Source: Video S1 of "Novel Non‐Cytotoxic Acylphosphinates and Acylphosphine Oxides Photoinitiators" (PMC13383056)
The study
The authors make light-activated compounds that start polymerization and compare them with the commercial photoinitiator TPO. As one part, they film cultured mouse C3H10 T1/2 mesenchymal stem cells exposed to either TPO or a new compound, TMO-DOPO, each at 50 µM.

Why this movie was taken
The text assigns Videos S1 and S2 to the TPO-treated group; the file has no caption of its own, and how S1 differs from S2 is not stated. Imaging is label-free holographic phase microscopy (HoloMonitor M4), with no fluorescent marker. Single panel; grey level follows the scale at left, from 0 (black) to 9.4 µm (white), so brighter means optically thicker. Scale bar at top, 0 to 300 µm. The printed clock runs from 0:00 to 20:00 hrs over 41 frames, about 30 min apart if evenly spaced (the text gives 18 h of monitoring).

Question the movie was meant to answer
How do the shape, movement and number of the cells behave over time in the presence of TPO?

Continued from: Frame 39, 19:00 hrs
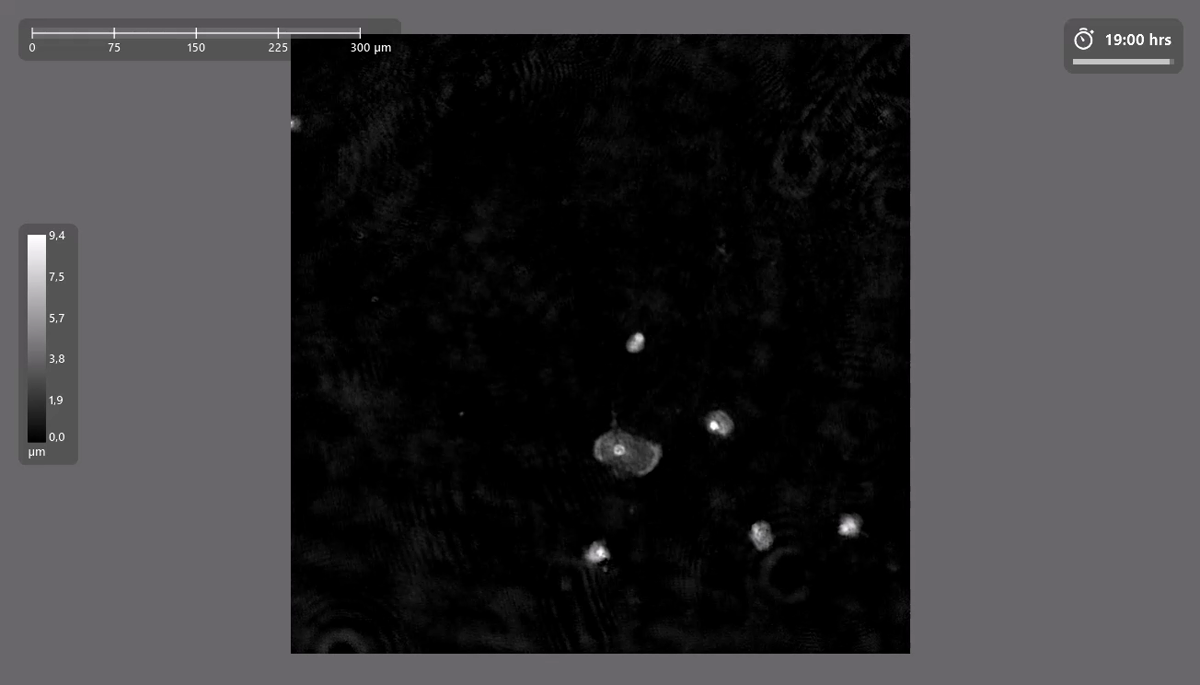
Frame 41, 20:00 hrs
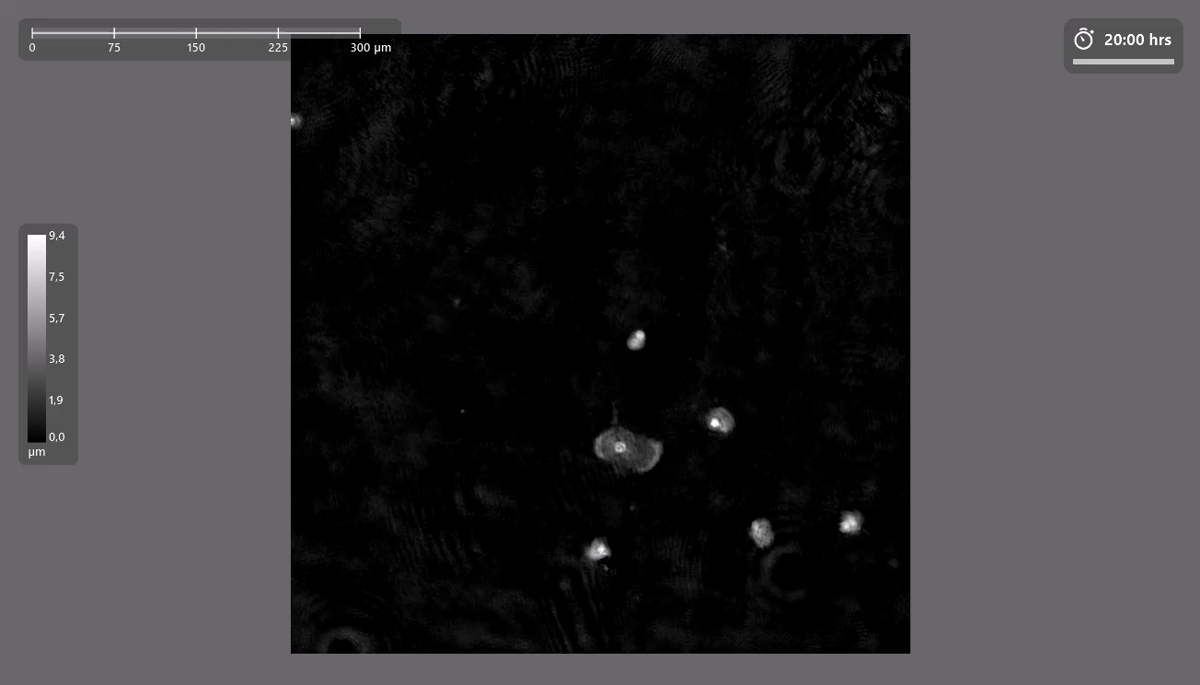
The cells end the movie as they have been for most of it: intact, but showing none of the movement expected of living mesenchymal cells. Over this last hour none crawls, respreads or divides. All six in the main group move back and forth with the isolated speck, ending about 3 µm from where they began, so this is field drift. The flattest cell keeps its rim, dense spot and strand. It measures about 64 µm long, against 66 µm at 4:00 and 73 µm at 1:00, so its slight shrinkage belongs almost wholly to the first few hours, when it was also losing optical thickness, and its footprint has been nearly constant since. Fading margins may account for part of that early change.

Across the 20 hours, cell shape and optical mass changed mainly in the first few hours, two once-spread cells disappeared by 3:30, and later displacement looked passive. No division was seen. Early loss of adhesion and cortical control, probably with membrane or energy failure, explains this best. Death is likely, but it needs a viability dye to confirm, and blaming TPO needs an untreated control.

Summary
Mesenchymal cells move by gripping the dish through integrins, extending actin-driven lamellae and pulling up the rear by myosin contraction. Here that cycle fails early. At 0:00 three of about seven cells are spread and four are already compact. By 0:30–1:00 the spread cells lose their tails, and the flattest becomes a pale body with a dense spot. Its optical thickness, summed over the whole cell, falls by about a third between 0:30 and 1:00 and by about half by 3:00; the other cells lose less. Since this sum follows dry mass, the cells are probably leaking as well as taking up water. By 1:30–3:00 the former crescent cell rounds to about 42 µm as a dim lobe fills its concave side. Large blebs forming as cortical and volume control fail would probably explain this.

Between 3:00 and 3:30 the crescent and field-edge cells disappear, probably by detaching. A compact cell drifts in, travels about 200 µm by 4:00 and catches on the dish by about 5:30. From then until 20:00 six intact cells remain in the main group, plus a body at the field edge. They show shared field drift, passive rocking and small shape changes, but no crawling, respreading or division.

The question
The movie answers the descriptive question clearly, but the role of TPO only partly. In its presence, spread cells lose their normal shape within about 1.5 hours (0:00 to 1:30) and none respreads. Early displacements and the 3:30–5:00 drift look passive; afterwards the cells are essentially immobile (6:30, 13:00, 20:00). Number goes from about seven to six in the main group, through two losses and one arrival (3:00 to 4:00), with no division seen.

The paper's other movies help. In Video S2, also TPO, elongated cells round up and thin within about an hour and then stay inert. In Videos S3 and S4, presumably the TMO-DOPO group, cells filmed for the same 20 hours stay spread, crawl and increase in number (about 18 to 29 and 17 to 23 objects in view), and in S4 rounded cells split into pairs that respread. So the imaging itself need not stop these cells. Death in the TPO movies is likely but unproven. S3 and S4 begin with more, and better spread, cells, several cells here were compact at 0:00, the time of TPO addition relative to the clock is unknown, and none of the four is identified as an untreated control, so TPO is the leading candidate but not the proven cause.

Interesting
First, a dense spot about 10–11 µm across persists in the flattest cell's pale body from 1:00 to 20:00, without visible fragmentation. It could be a condensed nucleus in a leaky cell, closer to necrosis than classical apoptosis. In prostate cell lines, a steep mass drop marks membrane rupture or fragmentation, and cells dying by the lytic route stayed adherent with large blebs (PMC6994697). I am moderately sure of the pattern and unsure of the spot's identity. Hoechst, propidium iodide and annexin V imaging, with caspase inhibition, would test it.

Second, the flattest cell keeps its position and strand for about 19 hours while apparently inert. Residual matrix adhesions may outlast cell activity, so attached cells could be miscounted as viable. I am fairly sure it stays anchored, less sure how. Vinculin and actin staining plus a viability dye would help.

Third, two cells vanish in the same half hour as the pair moves about 35 µm together, and in Video S2 several cells are displaced between the same two clock readings, 3:00 and 3:30. If the dishes were filmed together, a shared jolt may have removed weakly attached cells, making the timing of cell loss partly mechanical. It is not simply the onset of flow, because a fragment was already crossing the field at 1:00–2:00. I am moderately sure; tracer beads, faster imaging and collection of floating cells for viability staining would test it.

